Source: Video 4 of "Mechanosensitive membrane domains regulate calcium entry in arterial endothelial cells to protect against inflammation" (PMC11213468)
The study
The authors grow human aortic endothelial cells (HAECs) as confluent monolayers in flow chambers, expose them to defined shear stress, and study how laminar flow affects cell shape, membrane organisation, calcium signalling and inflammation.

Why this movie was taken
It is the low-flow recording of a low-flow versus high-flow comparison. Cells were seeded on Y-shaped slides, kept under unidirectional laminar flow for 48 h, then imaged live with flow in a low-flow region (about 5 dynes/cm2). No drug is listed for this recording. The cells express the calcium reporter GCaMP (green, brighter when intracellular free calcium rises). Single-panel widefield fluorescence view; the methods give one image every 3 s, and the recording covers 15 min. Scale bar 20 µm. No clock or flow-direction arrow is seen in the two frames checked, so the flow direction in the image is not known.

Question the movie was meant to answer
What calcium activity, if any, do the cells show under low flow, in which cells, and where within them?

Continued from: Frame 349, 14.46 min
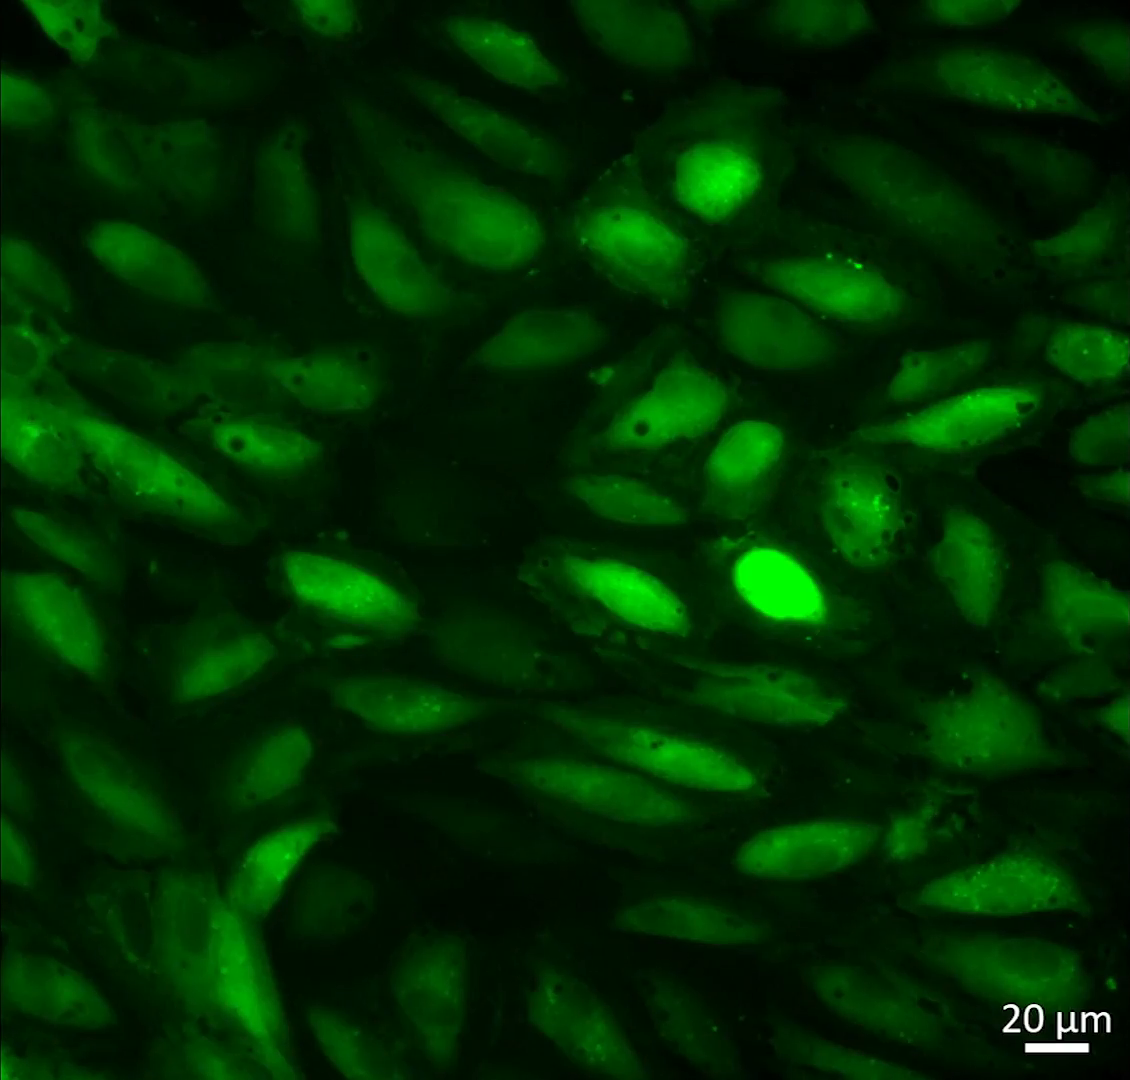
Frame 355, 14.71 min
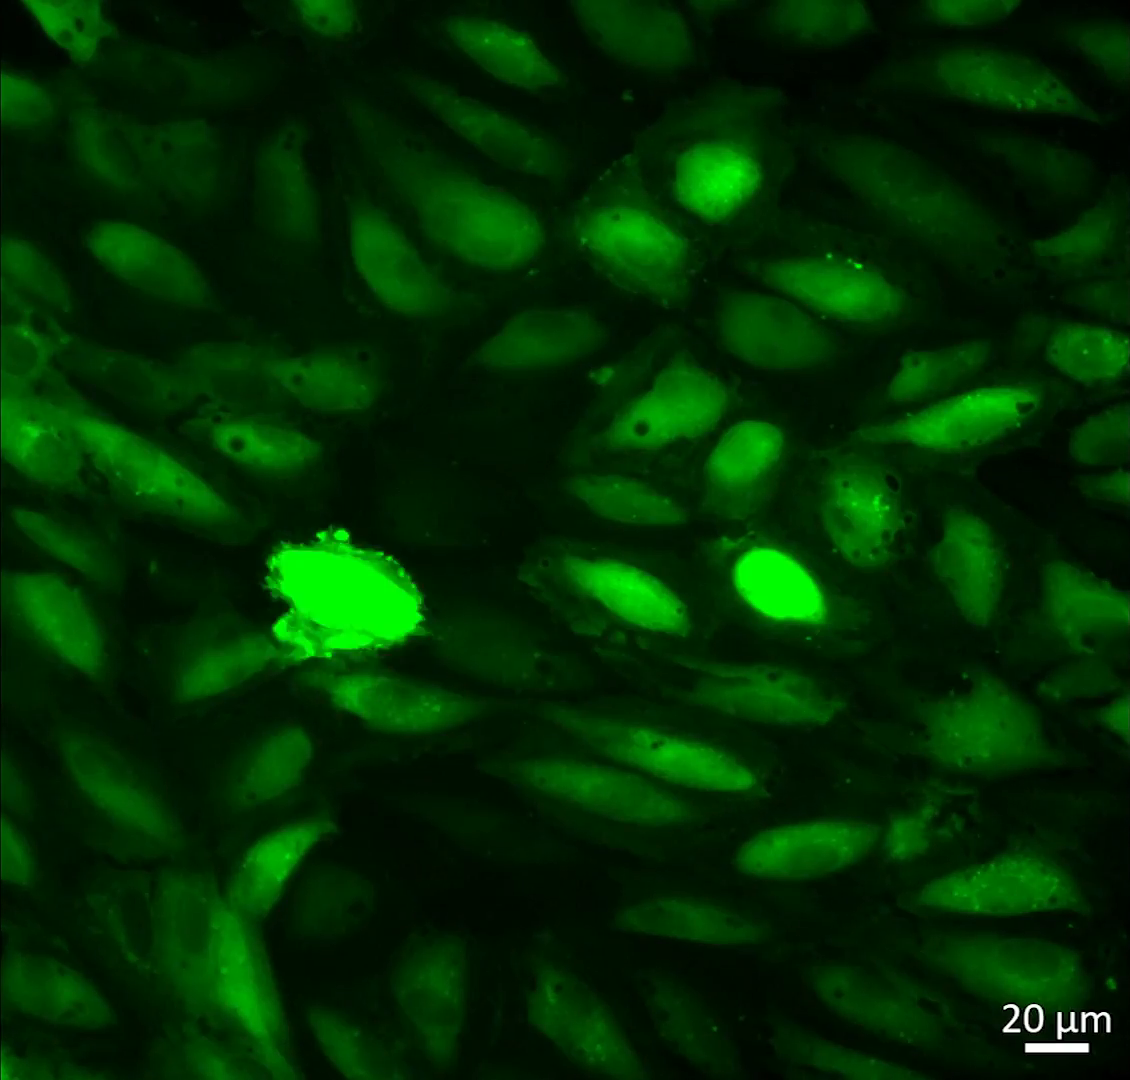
One endothelial cell has just flooded with calcium from end to end, the first whole-cell rise seen here. This spindle-shaped cell was at its usual GCaMP level in the previous image, about 15 s earlier; now its body is saturated while its main outline barely changes, so thickening cannot explain the jump. Its thin ruffled margin, the small blobs beyond it and the sliver on its other side light up too, suggesting they share its cytoplasm.

A rise this complete probably reflects regenerative ER release through IP3 receptors, perhaps triggered or boosted by channel entry. In sheared endothelium, focal ATP release can start such a wave at one site (PMC6297820). Membrane damage admitting medium calcium is an alternative. The saturation and the sampling hide where the rise began.

The puncta-bearing neighbour roughly doubles its signal over the 20-25 µm of its end facing this cell, while its far half stays at rest. Equally close areas on the flooded cell's other sides barely brighten, so glare cannot account for it. Gap junctions or released ATP could link the two; which fired first is unknown. A second neighbour brightens only at its nearest corner, which glare might explain. The irregular cell's end keeps fading. Signalling remains sparse, but is no longer confined to single poles.

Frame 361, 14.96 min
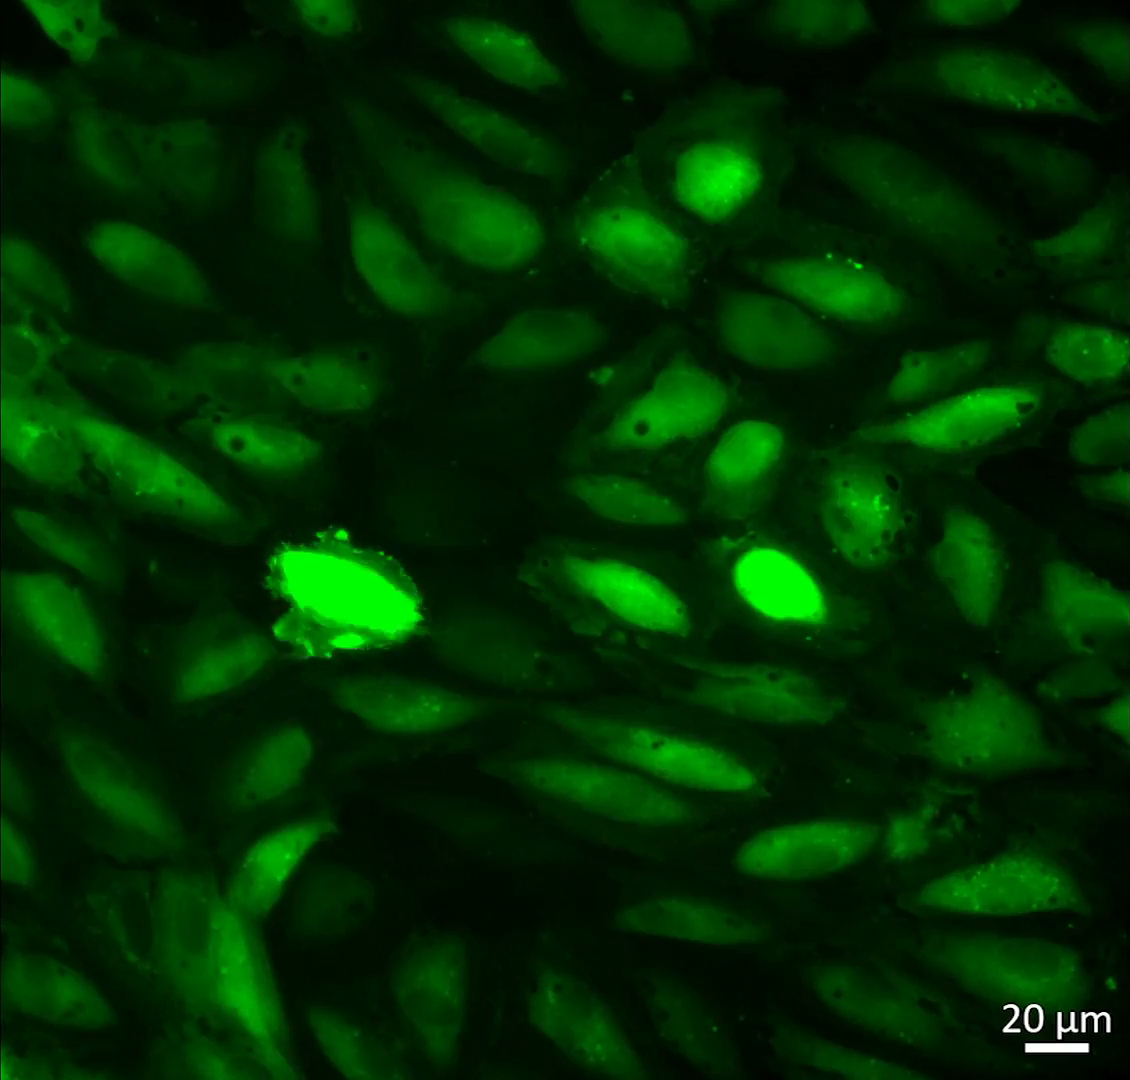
The endothelial cell that flooded with calcium is beginning to recover. In the next image, about 15 s later, GCaMP in the ruffled margin has lost roughly two-fifths of its rise and the saturated area has shrunk by about a fifth, while the outline stays nearly the same. The thick body and the sliver beside it remain very bright, and saturation could hide a fall in the body. Thin margins have much membrane per volume, so plasma-membrane pumps probably clear them first, with SERCA also refilling the ER. This early recovery fits a brief ER-driven response, but a small, resealing tear in the membrane is still possible.

The puncta-bearing neighbour has returned fully to its resting level at the facing end. The adjacent body still glares as strongly, so the neighbour had a real, brief calcium rise rather than scattered light, probably linked to the flood by gap junctions or ATP. It did not visibly spread onward. The irregular cell's end is also back near its resting level, completing its signal. Over nearly 15 min at about 5 dynes/cm2, signalling stays sparse and mostly local, with one whole-cell event.

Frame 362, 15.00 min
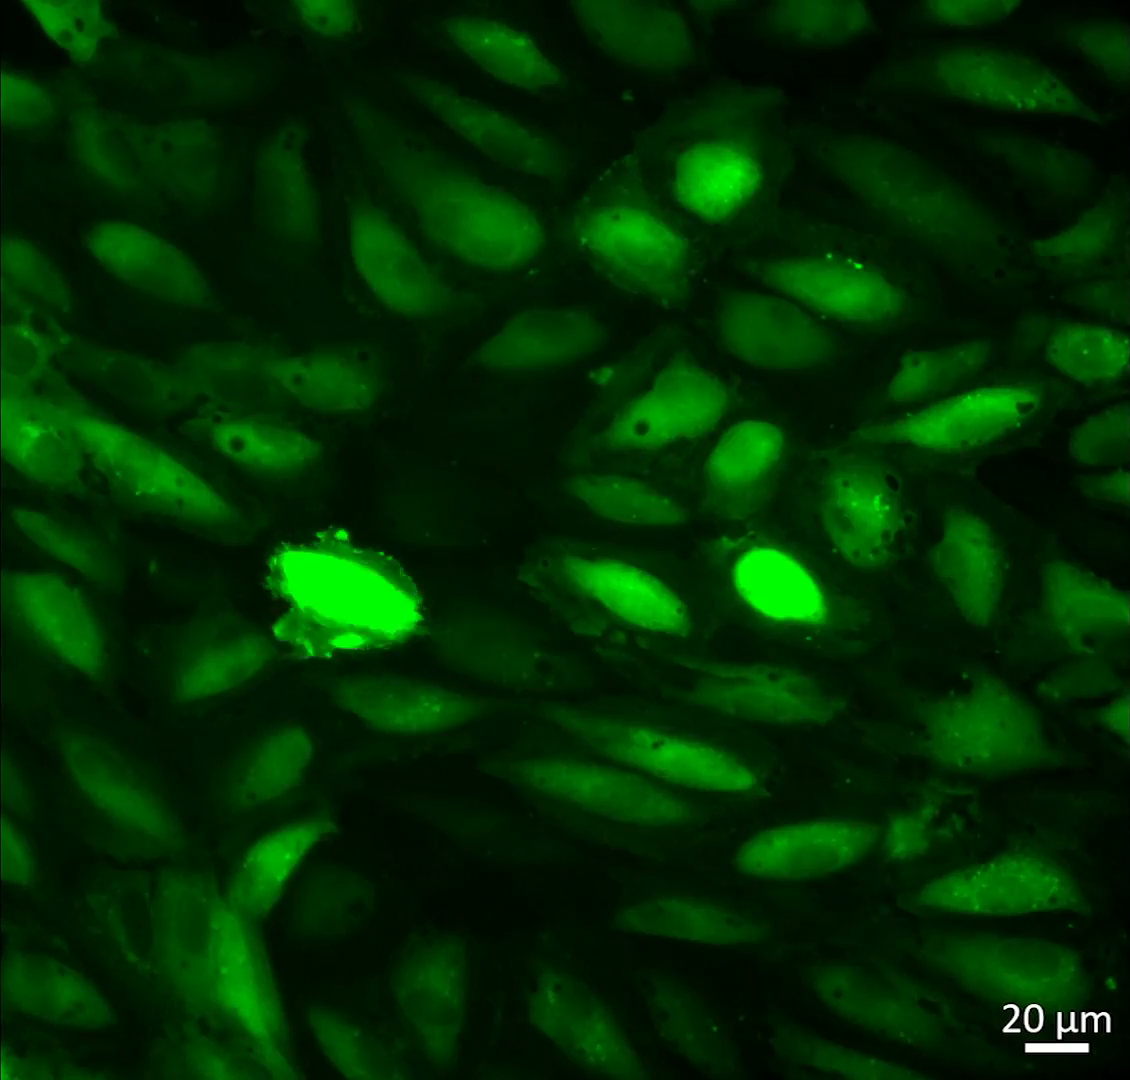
The monolayer adds nothing new in these last seconds, because the recording still shows the image just described. The flooded endothelial cell therefore stays saturated in its body with a partly dimmed margin at the end of the movie, and its full recovery is not seen. A brief ER-driven response and a calcium leak through injured membrane both remain possible. Its puncta-bearing neighbour ends at rest, and no other cell lights up, so the signal did not visibly spread onward.

Over 15 min at about 5 dynes/cm2, most cells visibly stayed at rest. Two cells showed strong signals confined to one end, one flooded throughout while a neighbour's facing end rose briefly, and a few thin processes or tips flickered faintly. The two end signals sat at nearly opposite ends, so the few events show no common polarity, and without flow direction neither end can be called upstream or downstream.

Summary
The endothelial cells sense flow at their surface and keep cytosolic calcium low, probably by balancing channel entry and ER release against SERCA and plasma-membrane pumps. After 48 h at about 5 dynes/cm2 the monolayer is confluent but incompletely aligned, and most cells hold a steady GCaMP signal for 15 min, apart from a slow field-wide fall of about a tenth that is probably bleaching. The movie holds each image for about 15 s, so it gives 61 time points and cannot time faster steps. One edge cell raises calcium about 2.6-fold at its outer pole at 2.25 min and is at rest in the next image. A thin, irregular cell brightens at one end from about 13.0 min, stays bright past 14.25 min, then falls over the last three images. By 14.75 min a spindle cell has flooded from body to margins. Its margin is partly dimmed by 15.00 min, but the body is still saturated. A neighbour doubles its signal at the facing end and recovers within about 15 s, with no visible onward spread. Fainter local rises appear in a thin margin (1.75 min), a thin process (7.0-7.5 min) and, doubtfully, a spindle cell's tip (about 7.0 min). A small ragged cell compacts by 4 min, extends an arm and draws it in again, without a detectable calcium trigger.

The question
Calcium activity under low flow is sparse: most cells stay at rest, two show strong signals at one end, one floods throughout together with a neighbour's facing end, and a few thin regions rise faintly. The two strong end signals lie at nearly opposite ends, so there is no common polarity, though two events are few. In the companion high-flow recording, sampled the same way, the same detection finds 95 events against 6 here, mostly at the same-facing ends of aligned cells; counting only rises above half of baseline gives 48 against 5. That supports lower activity at low flow, but these are one field each and the high-flow cells are somewhat brighter. Acutely, 4 dyne/cm2 does evoke calcium transients in other endothelial cells (PMC7948745), so the quiet here concerns cells after 48 h of flow. Brief events could be missed, saturation hides where the flood began, and the recording ends before the body recovers. Flow direction is unmarked, so no end can be called upstream or downstream.

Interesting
1. The flooding cell has a distinct round swelling just beyond one margin from about 9.5 min and a second by 12.5 min, minutes before its calcium rises. They could be ruffles, or blebs from a stressed membrane that later leaked. Confidence is low. Membrane-impermeant dye entry, with or without external calcium, would separate injury from ER release.

2. The puncta-bearing neighbour doubles its signal at its facing end, then returns to rest while the flooded body still glares, and equally close areas elsewhere barely brighten. A real local calcium rise is therefore likely (confidence high); coupling through gap junctions or ATP is a guess, and either cell could have fired first. Blocking connexins or adding apyrase, with faster confocal imaging and localised calcium uncaging in one cell, would test it.

3. The small ragged cell compacts and re-extends an arm repeatedly towards a fringe that stays in place. This could be cycles of actomyosin contraction and actin protrusion along retraction fibres, or a loose remnant moving in flow. Confidence is high in the shape change, low in the cause. Pausing flow, inhibiting ROCK, and imaging F-actin and a viability dye would distinguish them.

